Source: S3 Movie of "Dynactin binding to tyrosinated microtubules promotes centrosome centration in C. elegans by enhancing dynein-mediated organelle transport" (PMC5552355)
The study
Dynactin is an essential activator of the microtubule motor dynein and can itself bind microtubules, through the CAP-Gly domain and a neighbouring basic patch of its p150 subunit (DNC-1). The authors use genome editing to change these regions and test what dynactin's microtubule binding does in the first embryonic division.

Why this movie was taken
It is part of the first characterisation of the CAP-Gly point mutants. Three one-cell embryos in metaphase are shown side by side, labelled left to right: p150 wild type, G45R and F26L. The two mutations are equivalent to human ones that cause neurodegenerative disease. All embryos express GFP::p50 (DNC-2), which reports the dynactin complex; the display appears to be inverted greyscale, so darker would mean more GFP. Anterior is to the left. Each frame is a single confocal section through the embryo centre, taken every 0.2 s. Scale bar 10 µm. No clock is printed.

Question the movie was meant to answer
Where is dynactin in the dividing one-cell embryo, and does its distribution differ between wild type and each CAP-Gly mutant?

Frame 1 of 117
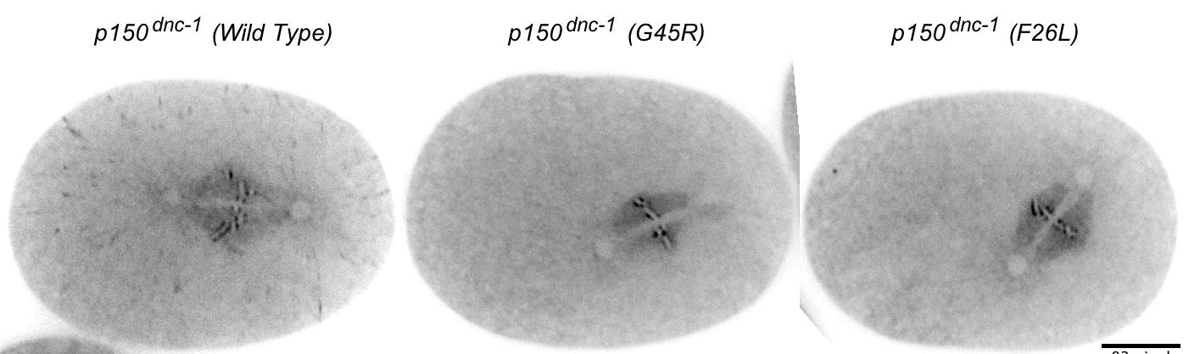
In the one-cell C. elegans embryo, two centrosomes organise a bipolar spindle and asters whose microtubules grow plus-end first toward the cortex. Dynein, activated by dynactin, walks toward minus ends. In other work it helps to centre and align the spindle, acts at kinetochores, and pulls on astral microtubules from the cortex. Dynactin can also ride growing plus ends through p150's CAP-Gly domain, and the mutants test what that binding contributes.

All three embryos have assembled spindles. GFP::p50 marks paired lines flanking paler chromosomes, as expected for dynactin at sister kinetochores, and fills the surrounding spindle region more diffusely; centrosomes stand out as pale discs, except that G45R's posterior one is out of view. Some wild-type chromosomes still lie obliquely, so alignment may be incomplete. The pale line between the poles is probably the membrane remnant between the two pronuclear compartments, which persists through much of mitosis in this zygote [PMC8956289].

Only the wild type also carries many short dynactin streaks through the cytoplasm and near the cortex, radially oriented like microtubule plus ends; their movement must confirm that. G45R and F26L cytoplasm is nearly uniform, suggesting that the mutations remove this pool while sparing kinetochore recruitment. Their spindles also lie tilted from the long axis, F26L by about 53° and G45R by roughly 25°, whereas the wild-type spindle follows it. That could reflect weakened or delayed dynein-driven rotation, but each genotype is one embryo.

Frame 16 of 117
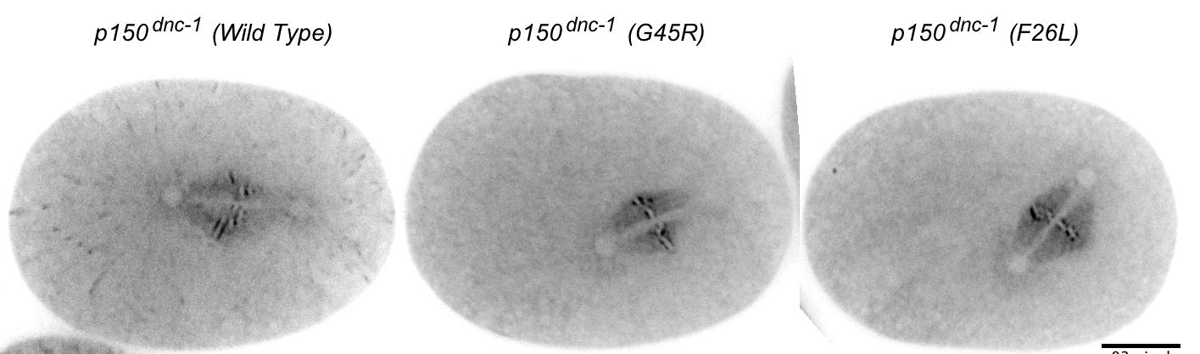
Wild-type dynactin is riding astral microtubule ends as they grow toward the cortex. Below the posterior centrosome, one GFP::p50 streak moves outward to the cell edge at about 0.7 µm/s while a fainter one follows more slowly along nearly the same line. Astral microtubule ends marked by EBP-2 grow at about 0.73 µm/s in this embryo in other work [PMC5437269], so the pace supports the earlier plus-end reading. This could deliver dynactin to the cortex, but arrival does not show that it is handed to dynein there or that it generates pulling force.

G45R and F26L still show no comparable travelling streaks, yet their paired kinetochore signals persist, so the two pools depend differently on an intact CAP-Gly domain. Both spindles stay tilted; F26L has turned by only about 1°.

The wild-type chromosomes look better aligned at the end, with the anterior centrosome clearer and the posterior one fainter. These changes arrive together within less than a second, and only in the wild type, while both mutants continue smoothly. A focal shift or a short gap in that embryo's recording is therefore likelier than sudden congression.

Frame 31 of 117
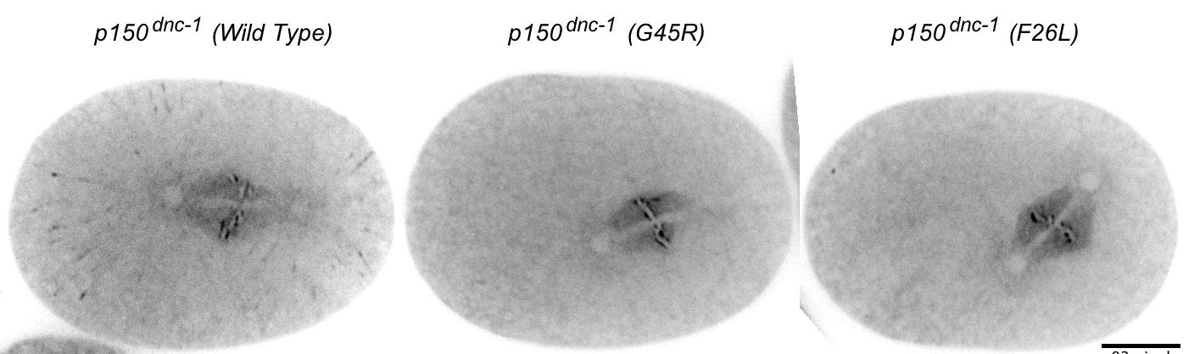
Both mutant spindles have begun to turn toward the long axis. In F26L the line joining the centrosomes swings by about 3.5° in 3 s, mostly because the posterior centrosome moves, while the distance between the poles stays the same; that argues against tilt through the focal plane. In G45R the pale midline and the kinetochore plate turn the same way by roughly 5°, less securely because only one pole is visible. Dynein pulling on astral microtubules could do this without visible dynactin at their tips, although nothing here reports force.

Wild-type dynactin keeps travelling outward on astral microtubules, now most clearly around the anterior aster. One GFP::p50 streak toward the anterior cortex advances about 1.5 µm, then slows near the end, still several micrometres short of the cell edge, as its long tail shrinks to a compact spot. A tip that pauses while older lattice loses dynactin would produce this; the microtubule leaving the focal plane is an alternative. Most moving spots drift outward at roughly half a micrometre per second, and several fade, probably by dynactin release, shortening of the microtubule or loss of focus.

G45R and F26L still lack clear travelling spots, so a chance quiet moment is a less likely explanation. Their kinetochores retain dynactin. Sisters stay close together in all three embryos, so anaphase has not begun.

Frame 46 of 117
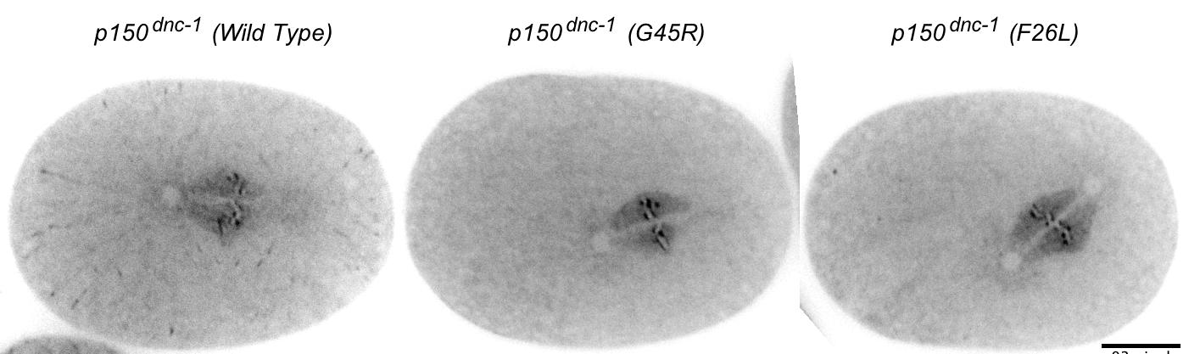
The two mutant spindles keep turning slowly toward the long axis, which favours delayed or weakened rotation over a complete block. In F26L the line joining the centrosomes swings by a further 5° or so in small, steady steps, and in G45R the kinetochore plate becomes more nearly perpendicular to the long axis. Dynein pulling on astral microtubules could drive this without much tip-bound dactin visible there. F26L's pole-to-pole distance does not shorten, so tilt through the focal plane is a poor explanation for it; in G45R, with one pole out of view, tilt could still contribute.

Wild-type dynactin still labels the asters. The anterior GFP::p50 spot that had slowed holds its place for about another second, then signal moves outward again on the same line, so the tip probably paused and resumed growth, unless a second tip came into focus just ahead. New streaks come into view beside the spindle, two of them along a line pointing back to the posterior centrosome, so the tips are loaded well before they reach the cortex. F26L's single anterior spot stays put, unlike a growing tip.

The wild-type posterior centrosome fades while a peripheral kinetochore pair merges into one line, probably because the spindle or chromosome tilts. Sisters elsewhere remain close together, consistent with continuing metaphase.

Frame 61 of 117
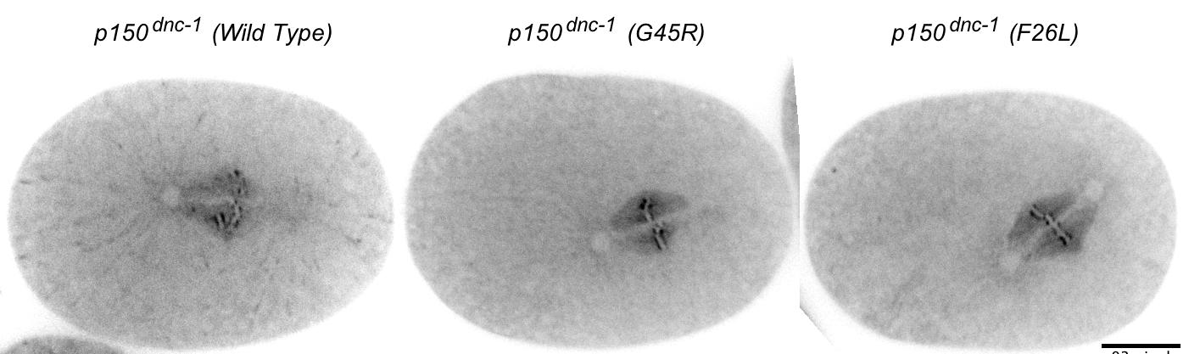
Wild-type microtubules keep extending with dynactin at their growing ends. Below the spindle, one GFP::p50 streak and then a second move away from the aster at very roughly 0.8 µm/s, matching the earlier estimate. Long, faint, slightly curved lines also run out from the anterior centrosome. Dynactin is therefore probably present weakly along some microtubule lattice, or several tips are following a shared track, as well as being concentrated at tips.

The wild-type peripheral kinetochore pair, merged earlier, resolves again into parallel lines. This supports a chromosome turning relative to the focal plane, rather than losing dynactin or separating its sisters. It still sits slightly anterior of the main plate, so alignment may be unfinished.

In G45R and F26L, paired kinetochores form tidier plates, suggesting that chromosomes can align without visible tip tracking, although tilt could contribute. F26L shows faint linear texture near its anterior aster but no clear travelling streak. Further rotation is slight at best, so the earlier swing has not clearly continued.

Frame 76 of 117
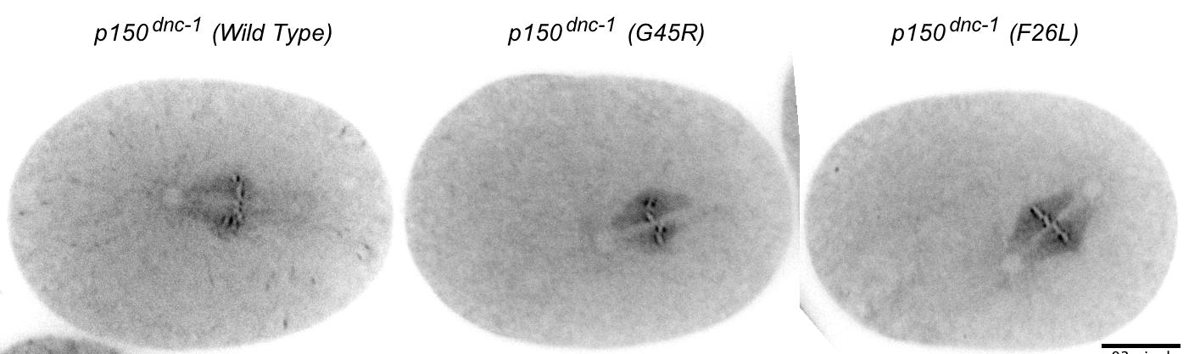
Wild-type chromosomes are congressing, but one is not yet in line. The lagging kinetochore pair on one side of the spindle moves from about 2 µm to about 1 µm from the plate in 3 s, while the anterior centrosome barely moves, and an oblique pair on the opposite side turns more upright. The plate ends straighter, with GFP::p50 still flanking the chromosomes, so sisters remain together. Microtubule attachments at kinetochores probably drive this alignment, but these images cannot assign it to dynein; tilt through the focal plane may contribute.

Wild-type dynactin tips again behave unevenly. Below the spindle, one streak hardly advances, rounds into a compact spot a few micrometres short of the cortex, then disappears, consistent with a stalled end losing dynactin or leaving focus. Long anterior lattice-like lines weaken, yet streaks persist near the posterior cortex.

G45R and F26L keep kinetochore dynactin without clear travelling tips. F26L's rotation pauses: its spindle swings back by about 2°, a small reversal compared with the roughly 12° already gained, as would happen if the pulls on its two asters were momentarily balanced.

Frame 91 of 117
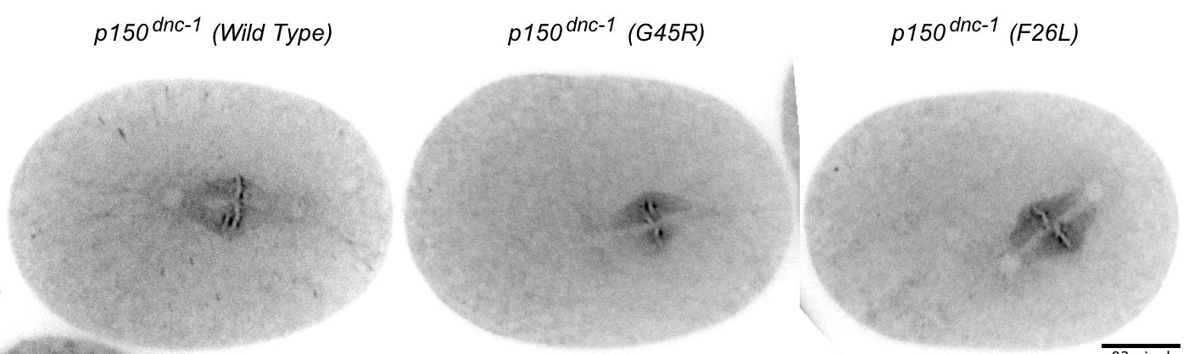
Wild-type dynactin tips keep turning over rather than building up at the cortex. Several GFP::p50 streaks near the posterior cortex fade, while others become prominent on the upper side of the anterior aster, aligned with lines back to its centrosome. Fresh microtubule ends probably load dynactin as older ends release it, shrink or leave focus. The faint anterior lattice-like lines persist.

The wild-type posterior centrosome becomes visible again as a pale disc, so its earlier fading was probably spindle movement through the focal plane. Most chromosomes now form one straight plate with sisters paired, but the lagging chromosome comes no closer and still sits about 1 µm to its anterior side.

In G45R, the anterior centrosome fades and the lower kinetochore pairs overlap into fewer marks, while the rest of the spindle stays in view. That suggests spindle tilt in depth, so its apparent angle is an unreliable measure of rotation. F26L keeps both centrosomes in view, and its axis begins to turn toward the long axis again, by about 2° at the end. Its plate becomes less straight at the same time, as the chromosomes on either side of the pale midline shift relative to each other. Neither mutant gains clear travelling tips, and anaphase has not begun in any embryo.

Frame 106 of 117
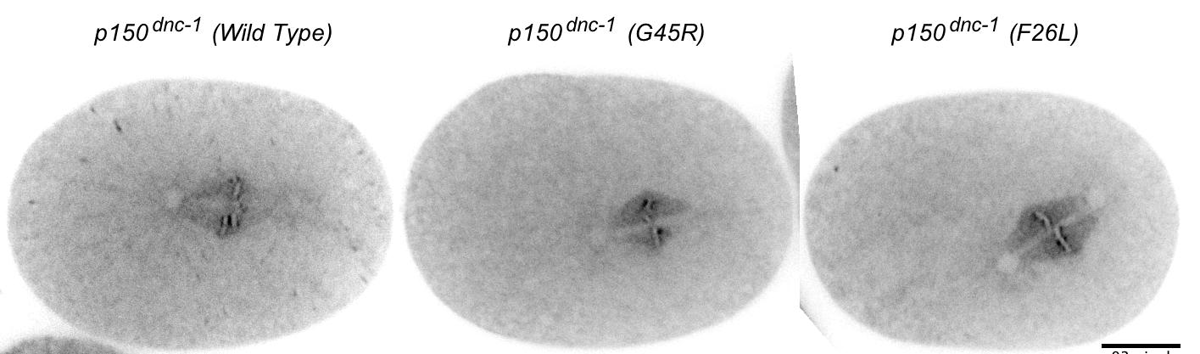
F26L's spindle is rotating toward the long axis again. The line joining its centrosomes turns by 4° to 5° in 3 s with the pole-to-pole distance unchanged, so the earlier standstill was a pause and rotation continues without visible tip-bound dynactin. G45R's midline ends only slightly less inclined, and its anterior centrosome returns faintly to view, so depth tilt still blurs its angle.

Wild-type dynactin keeps travelling on astral microtubule ends. On the upper side of the anterior aster, a prominent GFP::p50 streak advances about 1 µm toward the cortex in 3 s, mostly early on, roughly half the earlier pace, so growth rates probably vary between microtubules or over time. New streaks appear near the posterior cortex without lasting accumulation there, consistent with continued turnover. The wild-type posterior centrosome fades again, so that spindle probably keeps rocking slightly through the focal plane, which may also explain its reshuffled plate.

In F26L, the chromosomes form two slightly offset groups on either side of the pale line joining the poles. These are probably the two parental sets, still partly separated by pronuclear membrane remnants. Their kinetochores retain dynactin, although its intensity on one group fluctuates. Neither mutant shows clear travelling tips, and sisters remain together in all three embryos.

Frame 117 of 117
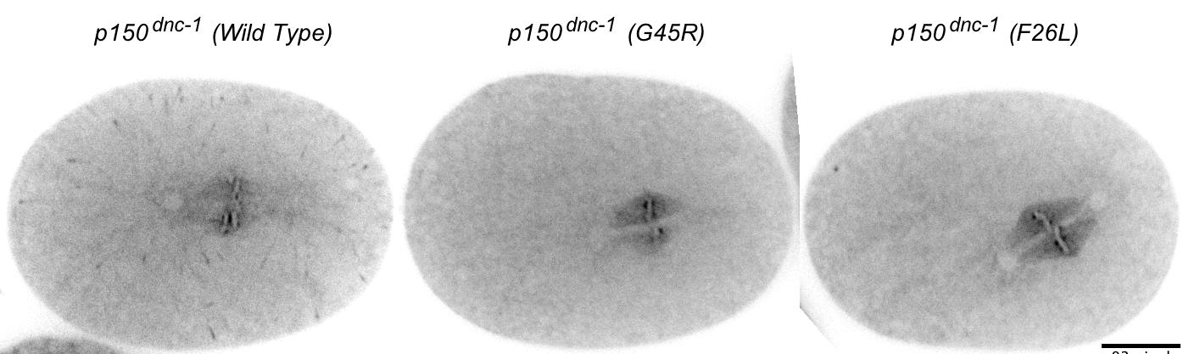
Wild-type dynactin tips keep turning over on astral microtubules to the end of the movie. The prominent GFP::p50 streak above the anterior aster stops advancing and fades in place, so its earlier slow pace may have preceded a stall; loss of focus is an alternative. Meanwhile, several radial streaks sharpen below the spindle and along the upper cortex, including one that barely moves outward, so growth remains uneven.

G45R and F26L end without clear travelling tips, and F26L's anterior spot never moves, although faint lines near its anterior aster could be weak lattice binding. Kinetochore dynactin persists in both, so its recruitment there does not require visible tip tracking. Reduced dynactin levels are not excluded.

F26L's spindle keeps turning and ends about 34° from the long axis, having started near 53°. Most of that swing comes from the posterior centrosome, which has moved about 3.5 µm while the anterior one moved about 1 µm. The spindle has not moved anteriorly: both mutant spindles still lie farther posterior than wild type, F26L most. Late rotation together with incomplete centration fits dynein-dependent positioning that works but is slow, though one embryo each cannot establish this.

One wild-type chromosome still lies about 1 µm anterior of the plate. Sisters stay paired and poles do not separate, so all three embryos remain in metaphase.

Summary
Three metaphase zygotes hold bipolar spindles between asters of growing microtubules while dynactin, reported by GFP::p50, occupies several places at once. It flanks chromosomes as paired kinetochore lines and fills the spindle region diffusely, leaving the centrosomes pale. In the wild type it also rides astral microtubule ends. Streaks move outward at about 0.5 µm/s on average and 0.7–0.8 µm/s at the fastest (about 3 and 12 s), while others slow, round up or fade (6, 15 and 23 s); one that slowed at 6 s probably resumed. New streaks keep appearing without lasting cortical build-up, so this pool turns over within seconds. Most wild-type chromosomes form a straight plate by about 15–18 s, but one stays about 1 µm anterior of it to the end. G45R and F26L keep kinetochore dynactin and form metaphase plates without clear travelling tips. Their spindles start tilted and posterior, then turn toward the long axis. F26L swings from about 53° to 34° in 23 s, with a pause at 12–17 s, at constant pole-to-pole distance, so this is real rotation rather than tilt in depth. G45R turns too, but tilt makes its angle less certain. Neither spindle becomes centred. Sisters stay paired throughout, so no embryo enters anaphase.

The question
In the wild type, dynactin is at kinetochores, diffusely in the spindle region and cytoplasm, and at growing astral microtubule ends, with weaker signal probably along some lattice. Both mutants retain the kinetochore and spindle pools but lack clear travelling tips. Frames 1, 31, 61 and 117 show the contrast, and movement between frames 1–16 and 46–61 supports the tip identity, as does a speed close to EBP-2-marked growth in other work (about 0.73 µm/s) [PMC5437269]. The movie answers clearly for these three embryos that visible tip tracking is lost. The same study's cortical movies show the same contrast at the cell surface for each mutant. How complete the loss is remains partly open: no microtubule marker is present, weak binding could be hidden, and G45R and F26L cannot be ranked.

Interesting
1. Both mutant spindles lie tilted and posterior, yet F26L rotates by almost 20° during metaphase, mostly by movement of its posterior centrosome (frames 1–117). Rotation therefore seems delayed or slow rather than blocked. The same study's chromosome and centrosome movies show other mutant spindles tilted in metaphase and aligned by anaphase. Confidence is high that F26L rotates, moderate for a delay and low for its cause, which could be weaker pulling or an earlier stage. Filming many embryos in three dimensions from pronuclear meeting, timed from nuclear envelope breakdown, would test this.

2. Wild-type tips sometimes pause or lose dynactin short of the cortex (6, 15 and 23 s). Microtubules may pause or shrink there, or leave focus. Confidence is moderate for the fading and low for its cause. Fast volumetric imaging with tubulin and EBP-2 markers would separate these.

3. A pale line joins the poles, and F26L chromosomes form two offset groups beside it (frames 91–106). Membrane remnants that persist between the parental chromosomes in this zygote [PMC8956289] probably keep the genomes apart and exclude dynactin. Confidence is moderate for the line's identity and low for any mutant effect. Membrane and lamin markers, with histone-labelled paternal chromosomes, would test it across genotypes.

